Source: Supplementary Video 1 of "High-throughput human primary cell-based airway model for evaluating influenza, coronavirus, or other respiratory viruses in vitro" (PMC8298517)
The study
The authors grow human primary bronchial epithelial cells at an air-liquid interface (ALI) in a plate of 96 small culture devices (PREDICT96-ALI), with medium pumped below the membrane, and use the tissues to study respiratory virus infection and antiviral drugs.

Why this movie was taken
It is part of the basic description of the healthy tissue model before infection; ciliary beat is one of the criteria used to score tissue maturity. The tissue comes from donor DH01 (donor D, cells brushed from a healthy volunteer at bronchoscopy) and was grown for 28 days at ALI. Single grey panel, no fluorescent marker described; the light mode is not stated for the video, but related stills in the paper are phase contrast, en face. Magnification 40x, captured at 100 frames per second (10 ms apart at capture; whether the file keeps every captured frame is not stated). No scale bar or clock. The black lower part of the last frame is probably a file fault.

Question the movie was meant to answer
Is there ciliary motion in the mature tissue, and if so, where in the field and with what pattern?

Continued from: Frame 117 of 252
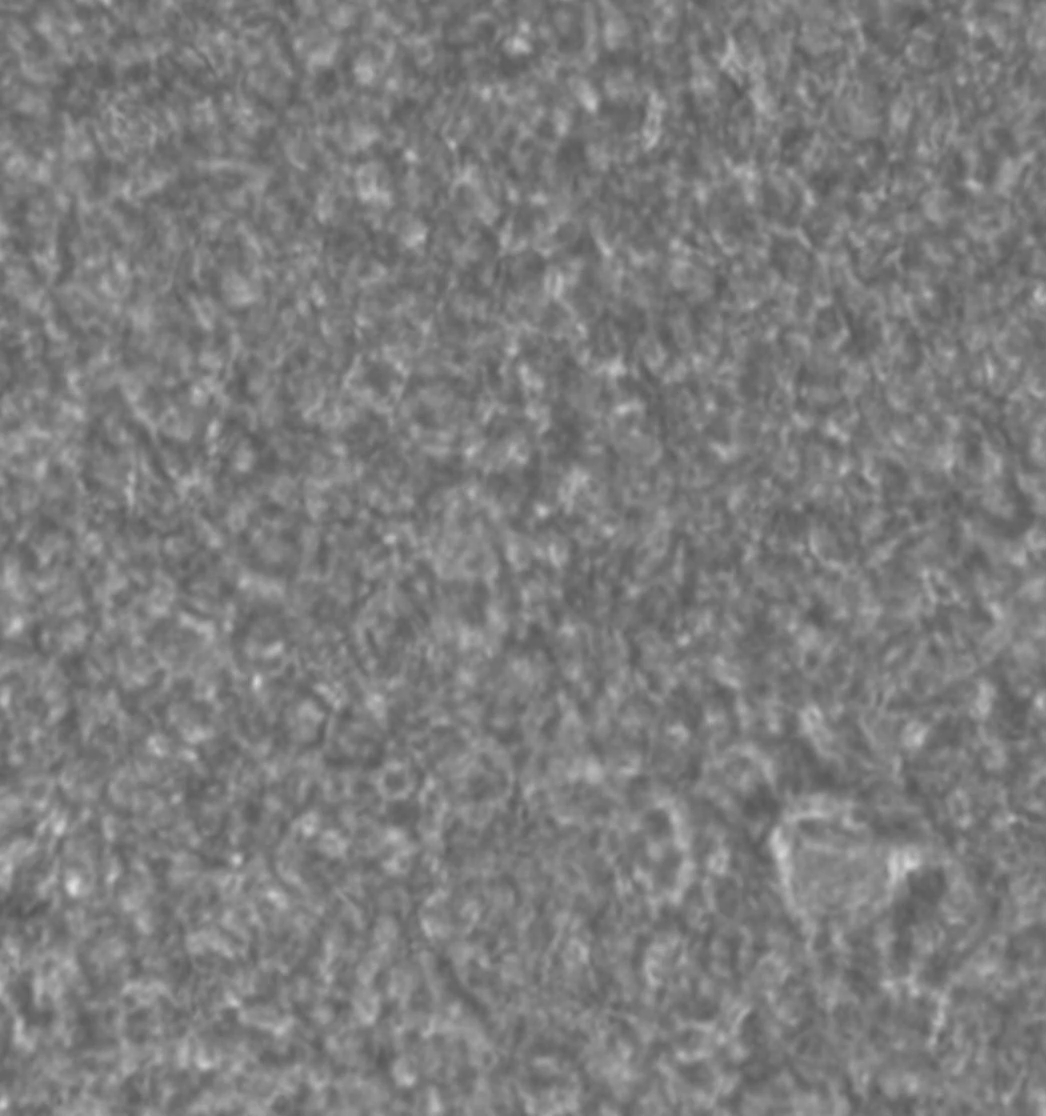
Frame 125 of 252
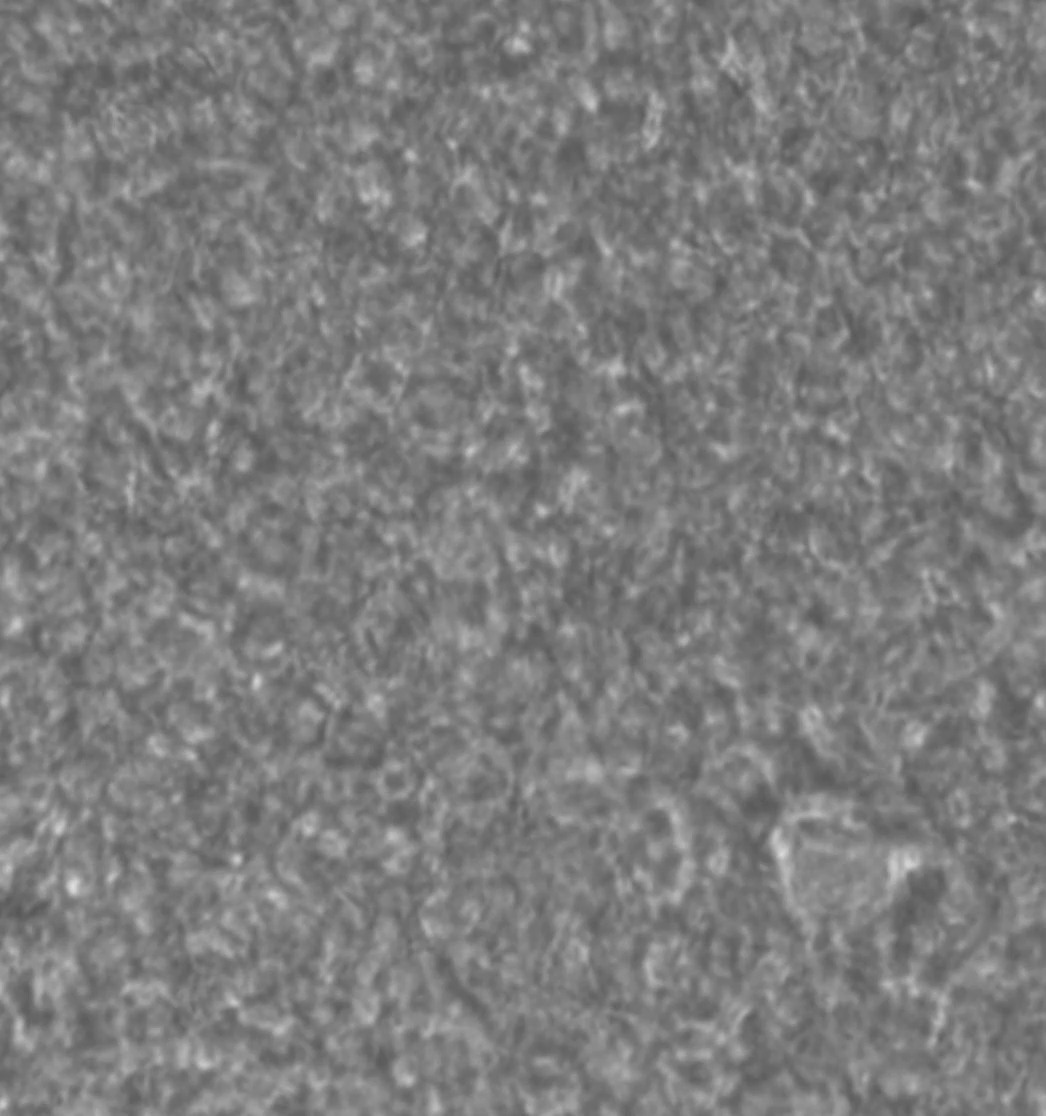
The multiciliated cells continue to beat, about 1.5–2.6 cycles each over these eight frames, in every patch identified earlier. The patch with the oblique dark bars flickers at about five times the level of the surface between patches, which is within the range of the others, so it is one active site among many.

Within the larger patches the contrast oscillates in place and does not sweep steadily across the cell. A metachronal wave would pass over the surface with a steady delay from one side to the other; no such delay is found here. Cilia on one small cell may be too few and too close together for a wave to show, or seen end-on the contrast may hide it.

These frames repeat frames 33–41 and add no new strokes. The nearby bright granules and the large pale body stay fixed.

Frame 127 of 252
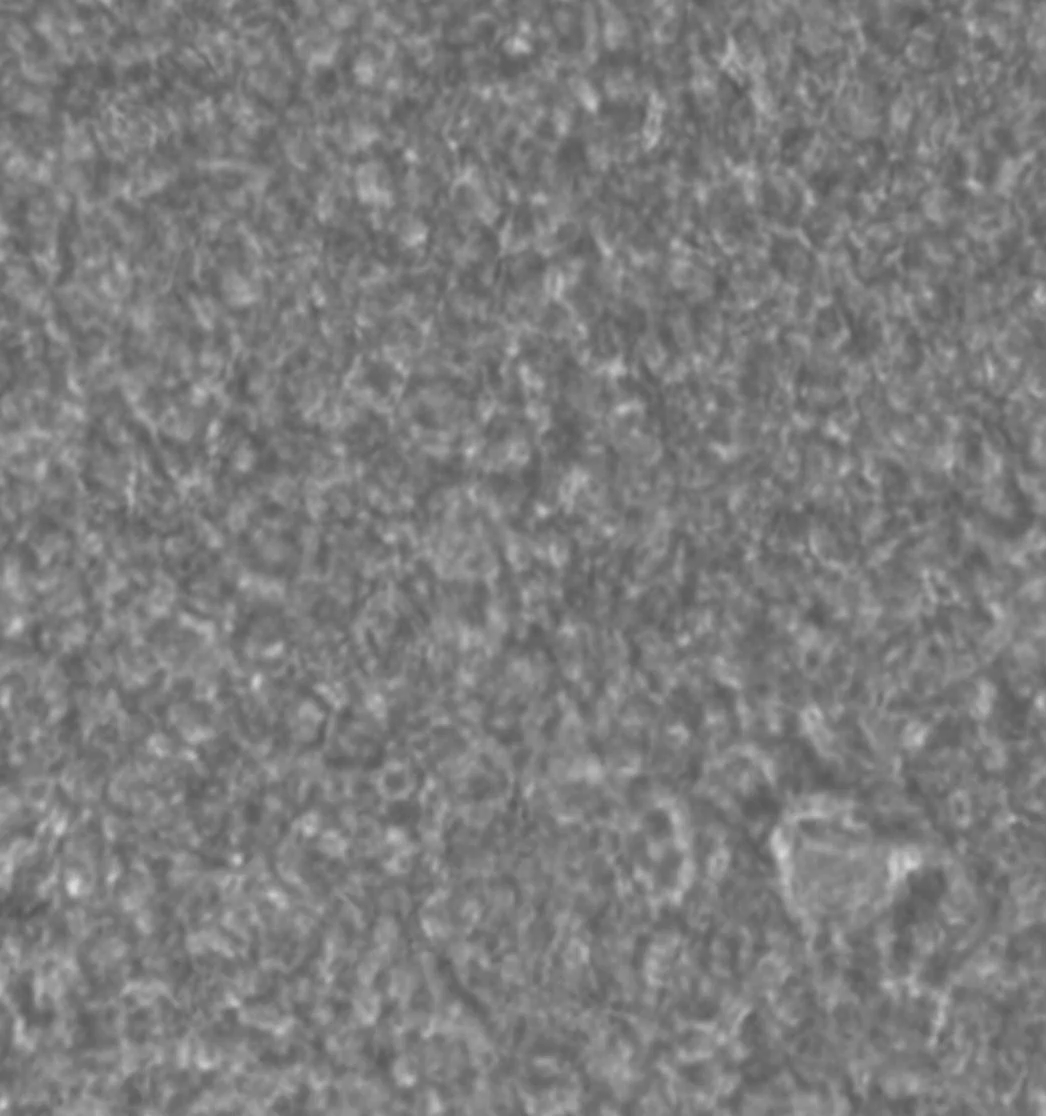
The beating cells are compared at two unrelated stroke phases, and the tissue between them matches. Nearly all the patches differ across the pair, by about three times the change elsewhere. Local rearrangements far from the pale rounded patch are therefore expected: many multiciliated cells are active there too. The large pale body and other landmarks keep their positions.

The image is partly lost again at frame 126, as at frames 42 and 84, so this step goes from the end of the clip to its start. It adds no new strokes and cannot give a rate.

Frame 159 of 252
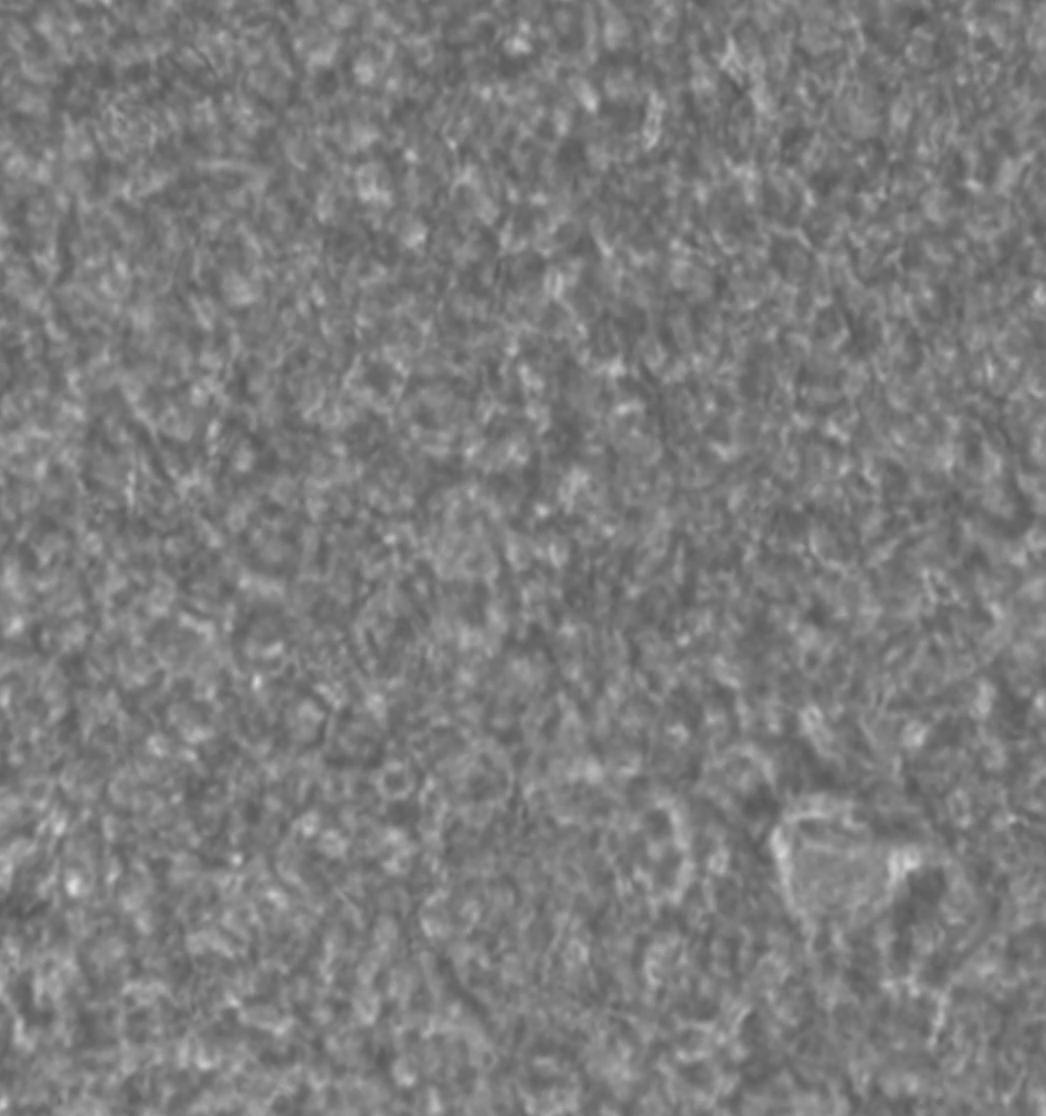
The multiciliated cells beat in place through this replay of frames 1–33, again about 6–10 cycles each, without visibly moving anything over the surface. Change is confined to the scattered beating patches, and the areas between them show no particle or streak travelling. All parts of the sheet share the same very small drift, so the tissue itself stays anchored.

Beating and transport are separate questions. Mucus at the edge of other bronchial cultures moved at about 200 µm per second (PMC5799192), which would cross tens of micrometres in about 320 ms, if every captured frame was kept. Any loose material in focus should then have shifted visibly. Either nothing loose is present, mucus is thin or has been washed away, or the strokes of these scattered cells do not add up to a directed flow. Clear fluid could still flow unseen, so absence of particles is not absence of transport.

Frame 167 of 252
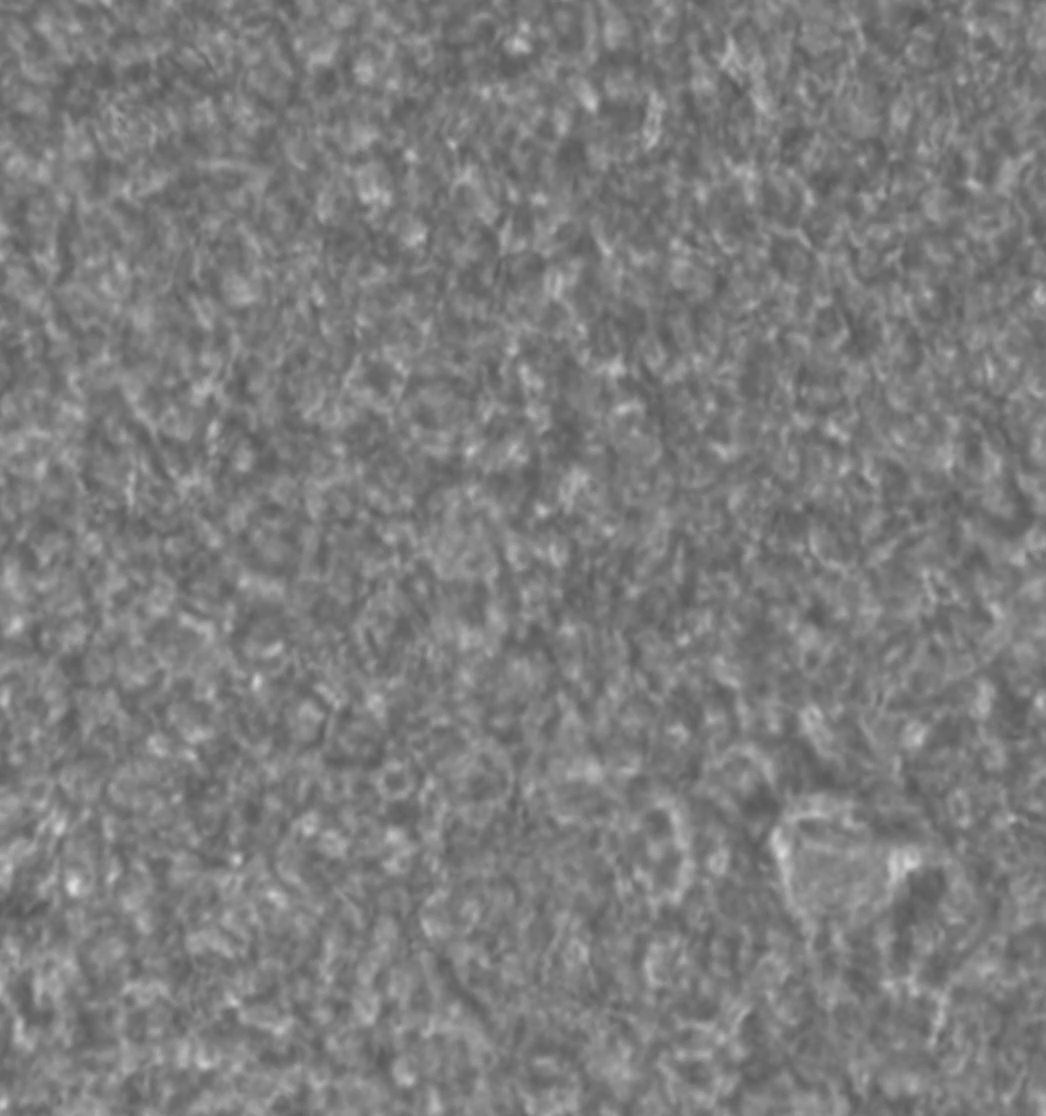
The multiciliated cells keep beating in all the patches, about 1.5–2.6 cycles each over these eight frames, with change seven times that of the surface between. The oblique bars below the pale rounded patch stay as fixed marks while the cell around them flickers.

The viewing angle explains why beating this widespread is hard to see by eye. Seen en face, cilia project from the apical surface along the line of sight, so a stroke mostly appears as shifting contrast over a fixed cell, not as a shaft visibly bending. The flicker is small beside the fixed grain of the layer, and a cycle lasts only 3–5.5 frames, so images taken five or six frames apart fall at unrelated phases and look like noise. Cells with weak or out-of-focus cilia could still be missed, so the quiet areas do not prove that those cells lack cilia.

These frames repeat frames 33–41 and add no new strokes.

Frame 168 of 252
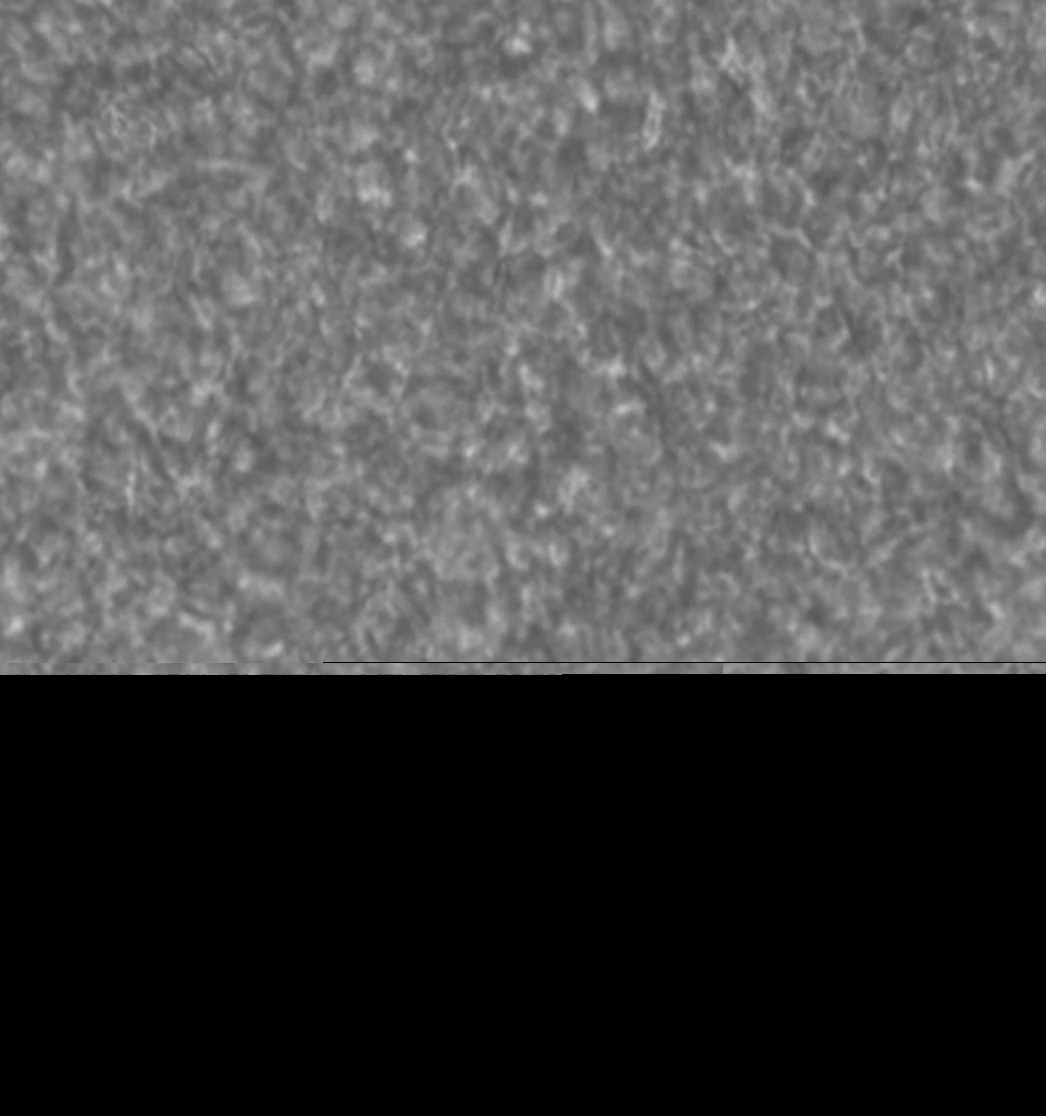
The multiciliated cells advance by part of a stroke in this single step, about 10 ms if every captured frame was kept. At 3–5.5 frames per cycle, one frame is about a fifth to a third of a beat, which is enough to see. In all the beating patches still visible, texture changes at least about three times as much as the surface between them. Cell-scale landmarks keep their positions.

The lower tissue, including the large pale body, is lost to the file fault, not to cell shedding or damage, so nothing can be said about its cilia in this frame. The fault falls at 168, four times 42, at the end of a fourth showing of the same clip.

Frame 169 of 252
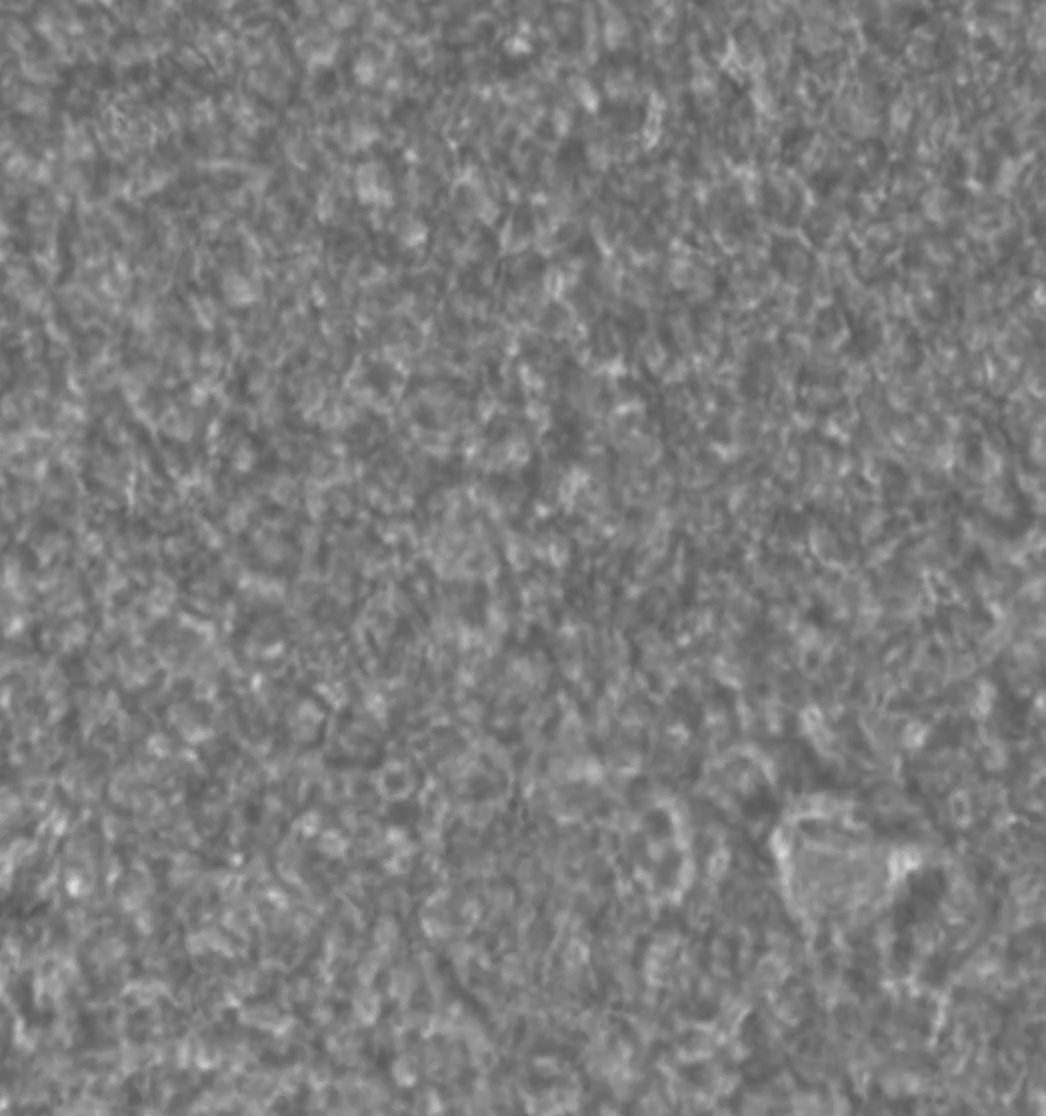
The beating cells in the upper tissue appear at a different stroke phase, and the rest of the layer is unchanged. The lower tissue is visible again, with the small ring, the arc-shaped structure and the large pale body in their earlier places, so its absence was not cell loss. Across this step the fine grain softens slightly everywhere, which is an image effect, but the beating patches change about three times more than their surroundings.

The step returns from the clip's end to its start, about 0.4 s earlier if every captured frame was kept. Sustained drift of the sheet or of mucus would then appear as a jump backward, yet landmarks in the upper tissue stay aligned. That fits cells held by their junctions and the membrane below, with cilia beating in place and no visible net transport.

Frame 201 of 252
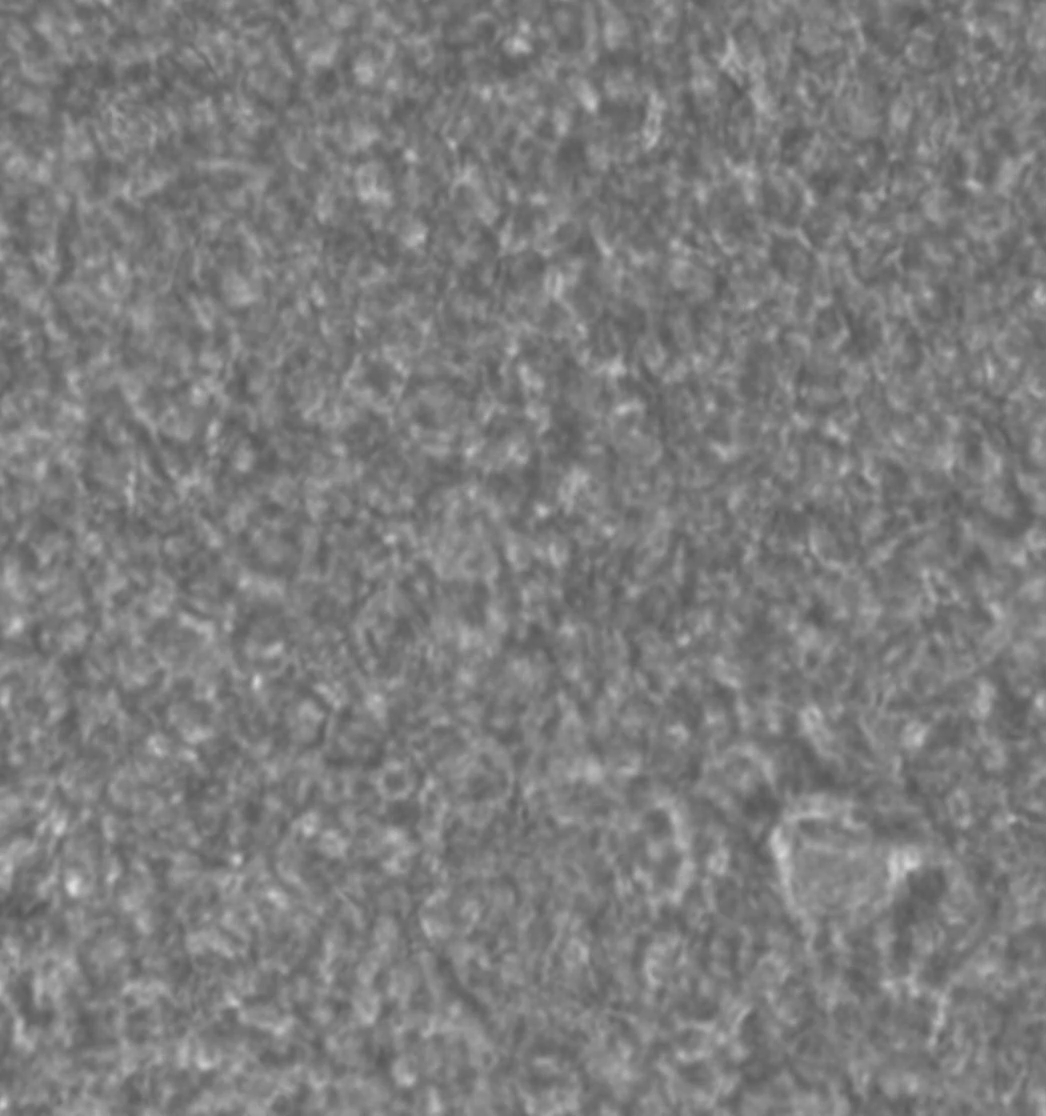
The multiciliated cells beat steadily in their scattered patches while the sheet stays anchored, through another replay of frames 1–33 with about 6–10 cycles each. No patch starts or stops. Dynein needs a continuous ATP supply to keep cilia moving, so steady beating shows that these cells were alive and energised throughout the clip.

On the cell below the pale rounded patch, the dark oblique bars mark a fixed structure, perhaps a fold or something beneath the surface. They are not themselves the stroke: they remain in place while the texture of the patch around and across them oscillates every four frames or so. The soft-to-sharp sequence seen when frames are sampled far apart is that oscillation caught at scattered phases. Jittering granules would not repeat at a regular period, which favours cilia.

Nothing is carried along the surface.

